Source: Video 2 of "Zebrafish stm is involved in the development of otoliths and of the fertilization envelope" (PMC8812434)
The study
The authors made a CRISPR/Cas9 line of zebrafish with a 14-base deletion and 1-base insertion in exon 7 of stm. The gene was already known from earlier work to be needed for otolith formation; otoliths are the ear stones used for balance. It was also picked out in a screen for genes upregulated at ovulation. They examine the mutants from embryo to adult.

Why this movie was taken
It is the embryo part of the behavioural tests. stm-/- fish from pairings of stm-/- parents, 5 days post-fertilization, lie in a dish and are touched with a glass tube. Bright field on an inverted microscope with a digital video camera; no fluorescent marker, so colour tints carry no information. Single panel, with several fish in view in the first frame. No wild-type fish are mentioned in the caption. No clock or scale bar is visible in the frames supplied, and the frame interval is not stated; many frames appear to be duplicates.

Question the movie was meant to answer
How do stm-/- fish at this age move and swim when touched?

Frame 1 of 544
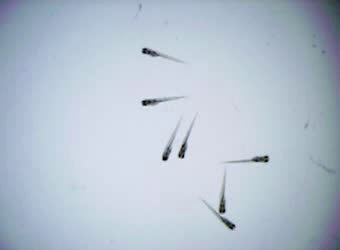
Seven stm-/- larvae rest in the dish with straight tails and mixed headings, and no glass tube is in view yet. The test will probe two linked systems. Touch excites sensory neurons in the skin (trigeminal on the head, Rohon-Beard and dorsal root ganglion cells on the body). These drive hindbrain reticulospinal neurons, including the Mauthner cells, and spinal circuits that bend the trunk muscle into a fast turn, then swimming. Balance comes from the inner ear, where otoliths load hair cells and, mainly through the utricle, signal tilt to vestibulospinal neurons that keep the fish dorsal side up. Starmaker is an otolith matrix protein known from earlier work to shape the mineral crystals.

The touch pathway does not need otoliths, so the likely expectation is that mutants can start an escape but may fail to hold posture or course. Zebrafish mutants lacking utricular function cannot balance upright [PMC10151581].

Posture may already be abnormal here. A fish seen from directly above shows two eyes flaring symmetrically and a thin, dark tail. Most of these larvae instead show a blocky head, a trunk that bulges to one side and a broad, pale tail, as if the flat of the tail faced the camera. They are probably rolled partly or fully toward their sides. An uninflated swim bladder could contribute, and no wild-type fish shows how siblings would rest.

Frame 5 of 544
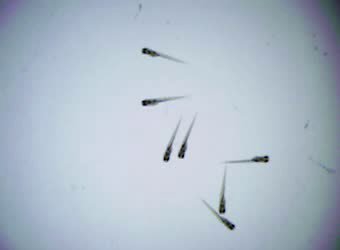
One larva, the left-hand member of the closely spaced pair, shifts a little headward, by well under a head width, and its head outline changes, going from one broad dark patch to a narrower, two-part pattern like its neighbour's. Because the change builds steadily and the tail stays straight, this is not a startle: a Mauthner-driven escape would bend the whole trunk. It is probably a slow roll or settling with slight drift, as a fish with weak utricular input might show. Pectoral fin strokes too fine to resolve, or residual water movement, could do the same, although the neighbour beside it stays put. The roll itself is only a guess at this resolution.

The other six larvae hold position and heading, with straight tails and no glass tube in view. The touch circuit is still untested, and quiet rest between swim bouts is also common in wild-type larvae, so this stillness says nothing yet about a motor defect.

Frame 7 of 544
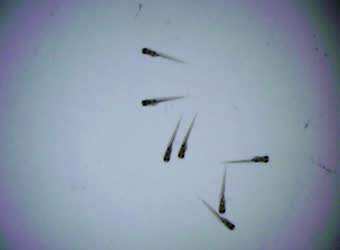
All seven larvae stay at rest, with the same positions and headings and straight trunks, so neither the escape circuit nor the swimming circuit has been visibly engaged. The larva that had shifted in the closely spaced pair barely moves now, and its head shows no further clear change. Its earlier drift therefore did not build into a continuing roll or a swim bout, which gives no added support to the guess of poor utricular control.

The field dims between the last two frames, perhaps from a camera exposure change or from something shading the lamp as the test is set up. If the light itself fell, the eyes would sense it: wild-type larvae of this age can answer a sudden darkening with a slow, large O-bend turn, often after a few hundred milliseconds. None bends here, but with the frame interval unknown this cannot count as a failed visual response. No tube is visible, so touch remains untested.

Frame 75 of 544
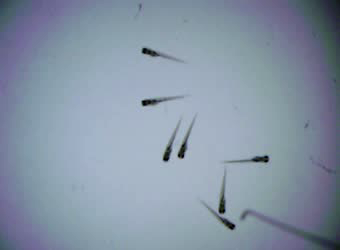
The larvae stay quiescent as the glass tube sweeps in above them. All seven keep their places and headings with straight trunks, so no swim bout or escape turn has moved any of them, and none has answered the earlier dimming with a lasting turn.

The tube enters late in this interval. Its blurred tip reaches the space beside the close pair and its shaft crosses the downward-facing larva, then it draws back past that larva's head and moves off ahead of the lowest one. The blur suggests that it lies above the plane of the fish, so touch endings have probably not been pressed. The approach could still reach the animals through the eyes, or as water flow that deflects lateral line hair cells, which carry a gelatinous cupula and need no otolith. Neither has triggered a visible Mauthner-type bend. This thin object may simply be below threshold, as it could be in wild-type larvae, so the lack of response does not show a sensory or motor defect. The first real touch test seems imminent.

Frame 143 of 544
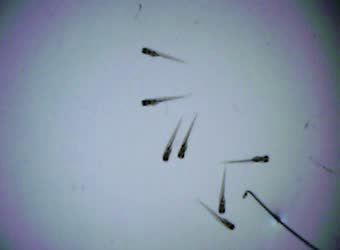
All seven larvae stay quiescent while the probe is drawn back and then brought in again, so the touch I called imminent has still not happened. No trunk bends and no fish changes place or heading, so neither the escape circuit nor a spontaneous swim bout has produced any lasting movement. A very brief bend that returned to rest could be missed between frames.

The stimulus itself has changed. The tube now looks sharp, and a bright glint has appeared along its shaft, probably the meniscus where it pierces the water, so the tip is likely near the larvae's depth. It stops about half a body length from the side of the nearest larva, too far to press trigeminal or trunk touch endings. Its advance should push some water past lateral line hair cells and move a dark object through the visual field, but both cues are probably weak. Staying still fits a high threshold for escape and does not show insensitivity or an otolith-related defect.

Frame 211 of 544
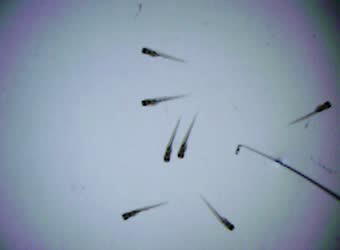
The mutants' touch-to-escape pathway works: two larvae flee in turn, each through a strong C-shaped bend. The tip first presses the side of the downward-facing larva's head and pushes it slightly aside for about ten frames without a response. Then the whole trunk bends, swinging the head away from the probe; a counterbend follows at once, and the larva straightens and stops about two body lengths away, some 70 degrees off its old heading. Trigeminal endings probably drove reticulospinal neurons, possibly the Mauthner cell. The delay suggests that slow pressure was below threshold.

The second larva bends as the tube reaches its tail. Its head turns roughly 60 to 80 degrees away from the probe, then counterturns, so its net heading changes little over a run of about 1.6 body lengths. This fits tail touch through Rohon-Beard or dorsal root ganglion cells, though water flow could contribute. In other work, stimulating several Rohon-Beard cells turns a larva away from the touched side [PMC4904276].

Posture changes too. The first larva comes out of its escape with both eyes flaring and a thin, dark tail, probably dorsal side up, but its tail then turns paler and broader, suggesting a slow roll. The second ends its run with a one-sided trunk bulge and pale tail, probably already rolled. Poor utricular input would fit. The untouched larvae stay in place, so the response is local.

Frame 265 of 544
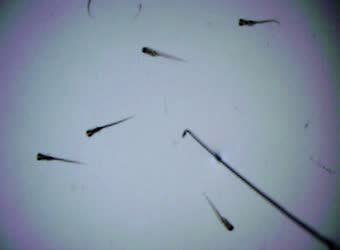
The touch again triggers a vigorous escape, and this time it spreads in a rapid sequence. The probe tip lies against the side of the nearer larva of the close pair, at the head and front trunk, for several frames before that larva bends and runs into its neighbour. One frame later both are strongly bent and parting. The lower-left larva makes a C-bend in the next frame and leaves past the lower edge; the larva above the pair bends a frame after that and swims out past the upper edge. The pair come to rest as two left-facing larvae. Trigeminal or Rohon-Beard endings probably started the first escape, and collision the second. The two bystanders answered later, so wakes felt by the lateral line, or vibration, could have recruited them. The upper-left and lowest larvae stay put.

Before this, the larva at the right edge drifts partly out of view, then makes an abrupt, unprobed turn of more than 100 degrees and a run of about two body lengths back into the dish. The dish wall may have prompted it.

Swimming goes with righting. The lower-left larva had been tilting, and a small unprobed tail stroke restores its thin, dark tail. The right-edge larva and both members of the pair, with broad, pale tails at rest, also show flaring eyes and thin tails after their runs. They are probably rolled at rest and dorsal side up after a bout. No spin is seen.

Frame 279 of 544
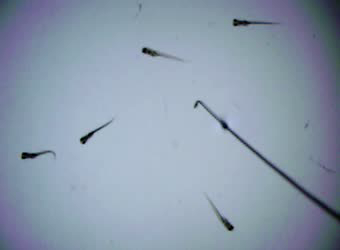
The larvae keep swimming weakly after the escape, with no new touch: the probe tip draws back and stays about a body length or more from any fish. The larva nearest the upper right corner straightens its curled tail tip, advances a fraction of a body length and stops, as after a single bout. The tail at the upper edge leaves view, so it belonged to a swimming larva.

The two left-hand larvae drift steadily headward, then the farther one throws its caudal tail into a sharp hook with only a small heading change. Spinal rhythm circuits are probably driving low-power caudal bends here, unlike the whole-trunk escape curve.

Both drifting larvae also look progressively shorter before that hook. They may be pitching nose-up or nose-down, as poor otolith signalling to vestibulospinal neurons could allow, though slight tail bending contributes in the nearer one, and wild-type larvae can pitch too. Neither circles or visibly spins. The two remaining larvae rest.

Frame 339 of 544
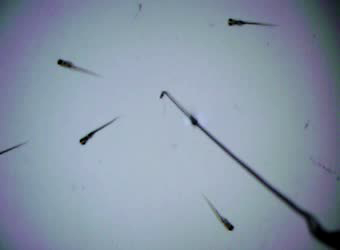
Tail touch again evokes a fast escape, and the fish then loses its posture. The probe tip overlaps the tail of the larva in the upper part of the dish, and about two frames later the whole body is bent. The head swings nearly 60 degrees to one side, the trunk bends alternately left and right over the next frames, and the larva straightens about 1.4 body lengths ahead, close to its old heading. Rohon-Beard or dorsal root ganglion cells probably drove this run. Before the touch its tail was broad and pale and its trunk bulged to one side, as in a fish rolled toward its side. During the run both eyes flare and the tail is thin and dark, so it was probably dorsal side up. As the strokes end and it glides, the pale, broad tail and bulge return within about ten frames. It probably rolls back once active swimming stops, as weak utricular drive to vestibulospinal neurons, or an uninflated swim bladder, could allow.

The far-left larva swims with alternating tail bends between advances that carry it mostly out of view at a new angle, so spinal circuits still generate separate, unprobed bouts. Its neighbour stays put but regains apparent length, by levelling its pitch or straightening its tail. The larva nearest the upper right corner only edges forward as the probe passes within a body length, still apparently upright, and the lowest rests.

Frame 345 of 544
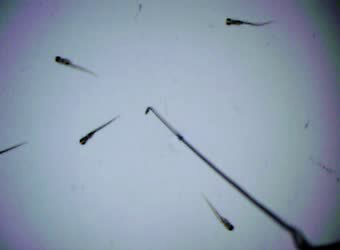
The larva nearest the upper right corner makes a gentle swim bout with clearly alternating strokes. Its straight tail bends to one side, then the other, then back again, while the head stays nearly on course and moves forward by only about a twentieth of a body length. In zebrafish, such slow swimming comes from spinal rhythm circuits whose crossed inhibition makes the two sides' muscles contract in turn. That circuit evidently works here, strengthening the earlier idea of low-power caudal swimming. The probe is more than two body lengths away, so the bout is probably spontaneous. This larva keeps its two flaring eyes and thin, dark tail, so it probably swims dorsal side up.

The upper left larva slides slowly headward, by less than a tenth of a body length, with no tail stroke. The slide has been slowing since its escape, so it is probably the end of that glide. Its tail stays broad and pale and its trunk bulges to one side, so it probably remains rolled. The contrast between the two siblings shows that the tilt belongs to the individual fish and not to the view.

The probe nears the middle left larva's tail without reaching it, and that fish stays still, so this touch is still untested.

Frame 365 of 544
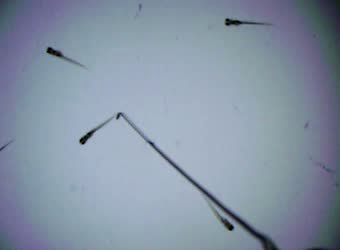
The larvae swim in short, self-limited bouts, the burst-and-glide pattern of zebrafish at this age, and one bout briefly rights a tilted fish. The upper left larva, until now pale-tailed and bulging to one side, makes at least three alternating tail bends. As it does so its eyes spread, its tail becomes thin and dark, and it advances about a quarter of a body length. It probably rolls dorsal side up. Once the strokes stop, the tail pales and broadens again and the trunk bulge returns over roughly 15 frames. This repeats what the same fish did after its escape. Its movement helps right it, but it does not hold that posture at rest, as weak utricular signalling or an uninflated swim bladder could explain.

The larva nearest the upper right corner ends its gentle bout with a straight tail and no roll. The far-left larva bends its tail to one side and the other, then moves further out of view at a steeper angle, probably a routine turn with no probe near.

The tube tip now meets or overlaps the middle left larva's tail tip, without a response yet; Rohon-Beard endings may not have been pressed. The lowest larva also rests with the shaft passing close above or beside its tail, probably above the water.

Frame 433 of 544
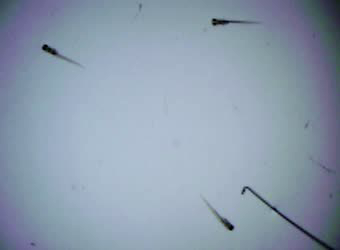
Touch on the middle left larva at last starts a vigorous escape, after a long tolerance. The tip lies across its tail and slides forward along it for about twenty frames with no response. Then, with the tip near the trunk, the body bends sharply, takes an S-shape and runs out past the left side of the dish. Rohon-Beard or dorsal root ganglion cells probably triggered this run, and slow, light pressure evidently did not reach threshold. The S-shape fits a wave of muscle contraction passing tailward, with opposite sides active at different levels. The head heading swings by nearly 50 degrees during the run, so the course curves, but no circle is seen before the fish leaves.

The upper left larva again shows a righting cycle, untouched. A weak tail bend moves it slightly forward and restores a thin, dark tail, and over the next 40 frames or so the tail pales and broadens as the fish apparently rolls back. This is the third such return to tilt after swimming.

The larva near the upper right corner makes two gentle bouts with alternating bends, advancing about a quarter of a body length in all, and stays apparently upright. The far-left larva leaves view after another bend. Both could be swimming spontaneously or answering water movement. The lowest larva rests even when the shaft passes over its head, supporting the idea that the shaft is above the water there.

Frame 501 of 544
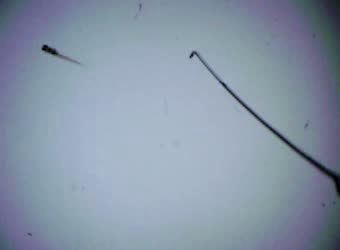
The lowest larva, which had ignored the shaft, now escapes on touch. The tip meets the side of its head and front trunk, and within about two frames the body is sharply bent, with the head turned away from the probe toward the other side; a frame later only the tail shows at the lower edge. Trigeminal or Rohon-Beard touch endings probably drove a reticulospinal escape. Its earlier rest therefore did not mean insensitivity.

The untouched larva toward the upper right swims on by itself. It starts with a strong bend and a run of nearly a body length before the lowest larva is touched, so that escape cannot have triggered it. A slower bout with alternating bends follows and turns its heading slightly. It then darts out past the upper edge. Within two or three frames a larva, probably the same one turned back at the wall, re-enters nearer the upper left and runs out past the left side. The bouts drive it well, and its two-part head and thin tail give no sign of roll before it leaves.

The upper left larva rests throughout with the broad, pale tail of a tilted fish. The swimmer passes less than a body length from its head without rousing it, so a nearby wake alone is not always enough to trigger escape. The tube is still distant.

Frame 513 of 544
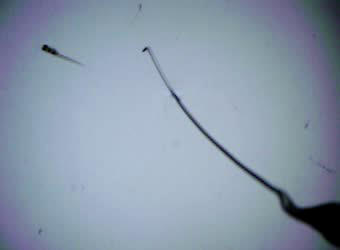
A larva in fast swimming crosses the left side of the dish, showing that high-power left-right alternation works in these mutants. It appears with its trunk and tail bent in an S-shape, and within two frames, about one and a half body lengths further headward, that shape has become roughly its mirror image. Its tail then leaves past the lower left corner. Spinal circuits with crossed inhibition are probably sending contraction waves tailward on each side in turn. Its course bends only slightly outward, without circling in view. The probe is several body lengths away, so the trigger is unknown; it may be an earlier escaper returning along the wall.

A particle beside its path had only been creeping, but just after the fish passes it changes direction and moves about ten times faster, then slows. A swimmer's wake therefore does move nearby water, supporting wakes as a possible cue. The upper left larva, more than a body length from that path, stays still and still looks tilted, with a pale, broad tail. The probe advances to about 1.3 body lengths from its tail, so it remains untested by touch.

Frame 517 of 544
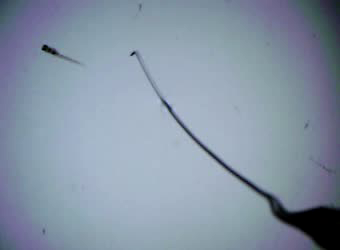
The one larva left in view stays quiescent as the probe closes to about one body length from its tail tip. Its trunk stays straight, and its position and heading do not change, so neither a spontaneous bout nor an escape has started. Its touch endings have not been reached. Any flow the slowly moving tube sends past its lateral line, or any visual cue from the tube, is evidently not enough to trigger escape, as with earlier distant approaches.

The head outline also holds steady, but in the tilted form: the tail is broad and pale and the trunk bulges to one side. The fish therefore is not rolling now; it is probably resting rolled, with no righting attempt. Support from the dish floor could keep it there without active balance control.

Near the lower left, the particle beside the recent swimmer's path keeps drifting slightly, probably in the remains of its wake, but the resting larva is not visibly moved by any such flow.

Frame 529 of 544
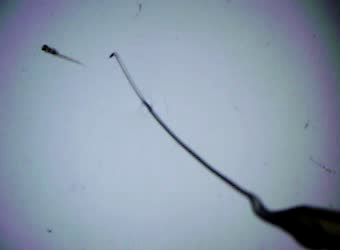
The last larva in view stays quiescent as the probe nears it. Its trunk and tail remain straight and its place, heading and head outline are unchanged, even though the tip closes from about one body length to roughly 0.6 of a body length behind its tail. Rohon-Beard and dorsal root ganglion endings in the tail skin still have not been pressed, so this is not a failed touch response.

The tube advances in small steps, so any flow it sends to the tail's lateral line hair cells is probably weak and below escape threshold. Several siblings likewise held still at this range and fled only once the tip lay on the body, some after many frames of light contact. That fits a circuit gated mainly by firm or sudden touch, but wild-type larvae could rest in the same way.

The particle near the lower left still drifts and turns, so water there keeps moving after the swimmer's pass, without visibly displacing this larva. The fish stays in its tilted rest posture, with a pale, broad tail, and makes no stroke that could right it.

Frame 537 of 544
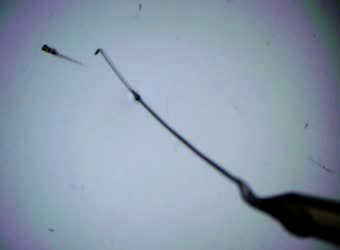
The last larva in view still rests, with no escape or spontaneous bout: its trunk and tail stay straight, and its place, heading and head outline hold, while the tip closes from about 0.6 to a third of a body length from its tail. The tip is also coming in slightly to one side of the tail. Rohon-Beard and dorsal root ganglion endings there remain unpressed, so touch is still untested in this fish.

The silent interval narrows what can trigger its escape circuit. Any flow from the stepwise advance reaching lateral line hair cells on the tail, and any sight of the tube from behind, are probably still too weak to bring reticulospinal neurons to threshold. Siblings that fled with the tip on the body suggest that the remaining gap matters, but a wild-type larva could wait equally quietly. Its posture is stable but tilted, with the pale, broad tail seen between its earlier bouts. Staying tilted without a correcting stroke is what weak otolith drive would allow, although a fish lying on the floor may also need no correction.

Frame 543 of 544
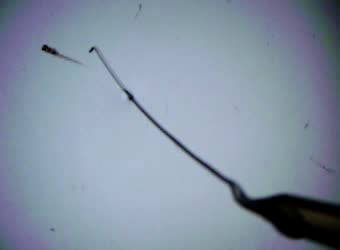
The last larva in view stays quiescent, with trunk, tail, heading and head outline unchanged, so neither its escape circuit nor its swimming circuit is visibly engaged. The tip has moved level with the tail tip, off to one side, but the gap has narrowed only slightly, to about 0.3 of a body length. Touch endings in the tail skin are still unpressed, so this near-final frame holds no touch result for this approach. This is the same larva that escaped when its tail was touched earlier, so its rest is not evidence of insensitivity.

Taken together, the stm-/- larvae escape vigorously with C-bends when the probe presses them, swim with left-right alternation and make unprobed bouts, so the spinal and trunk motor machinery works. Posture is what looks fragile. Larvae at rest mostly look rolled, with pale, broad tails; active swimming brings several to a dorsal-up form, and this one rolled back three times after its bouts. Otolith mutants in other work also fail to stay upright [PMC10151581], so weak utricular signalling is a likely cause, but an uninflated swim bladder could do the same. Some siblings stayed apparently upright at rest, no sustained circling or spinning was seen, and without wild-type fish the defect cannot be measured.

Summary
Touch endings in larval skin excite hindbrain reticulospinal neurons and spinal circuits that bend the trunk, while otolith-loaded hair cells inform posture. All seven stm-/- larvae rested straight-bodied, most apparently rolled toward their sides, until the probe touched one (frames 1–165). A larva pressed at the head made a C-bend and fled (frame 176), and another did so as the tip reached its tail (frame 205). Touching one of a close pair set off the pair, then two bystanders, within about four frames (frames 256–259). Larvae touched at the tail or trunk then ran (frames 324 and 387), and the lowest larva bent away and left after touch at its head (frames 446–449). Between probes, larvae made short bouts with alternating tail bends (frames 343–346, 346–349, 368–374, 387–392), and one crossed the dish with S-shaped, mirror-reversing bends (frames 503–506). Swimming often turned a tilted larva dorsal side up, and one rolled back after each of three bouts. It rested tilted to frame 543, the probe about 0.3 of a body length away. Spinal rhythm circuits and trunk muscle therefore work, while posture at rest looks unstable. Frame numbers are the only times, because the frame interval is unknown.

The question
The movie answers this largely. Every probed larva escaped once the tip was on or at its body, with a strong bend away or to one side, then alternating strokes; the runs that stayed in view covered about 1.4 to two body lengths (frames 176, 205, 256, 324, 387, 448). Several first tolerated slow contact, for up to about twenty frames. They also swam in unprobed bouts with left-right alternation. No sustained circling or spinning was seen, though some paths curved or left view. Posture differed between rest and movement. Tilted larvae had broad, pale tails and a one-sided trunk bulge; swimming larvae had flaring eyes and thin, dark tails. This fits a balance defect from weak utricular input, as in other zebrafish mutants that cannot stay upright [PMC10151581]. It is not proof: some larvae rested apparently upright after swimming, the swim bladders cannot be judged, and no wild-type fish are shown.

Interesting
1. One larva became apparently upright with each bout and rolled back as it glided or rested, over about 10 frames (after frame 326), 15 to 25 frames (after frame 348) and 40 frames (after frame 382). Active swimming may supply righting that the resting fish cannot hold. Confidence is moderate for the roll, low for the cause, since loss of utricular function is also linked to poor swim bladder inflation [PMC10281257]. Film mutants and wild-type siblings from the side, in light and darkness, and score each fish's otoliths and swim bladder.

2. Larvae tolerated slow contact for roughly 11 frames at the head (frames 165–175), 7 beside the head and trunk (249–255) and 20 along the tail (365–386) before bolting. Escape may need firm or sudden skin deformation more than mere contact. Confidence is moderate for the delay, low for the sensor, because depth is unseen. Use a controlled-speed probe with force readout and high-speed imaging, in mutants and siblings.

3. Touching one larva displaced its neighbour, then two bystanders one after another (frames 256–259), yet another larva ignored a swimmer passing less than a body length from its head (frames 479–480). Collisions, wakes or vibration could spread escape only when strong; a particle sped up about tenfold after a swimmer passed (frames 506–510). Confidence is moderate for the spread, low for the cue. Test single and paired larvae, some behind transparent barriers, with and without the lateral line.

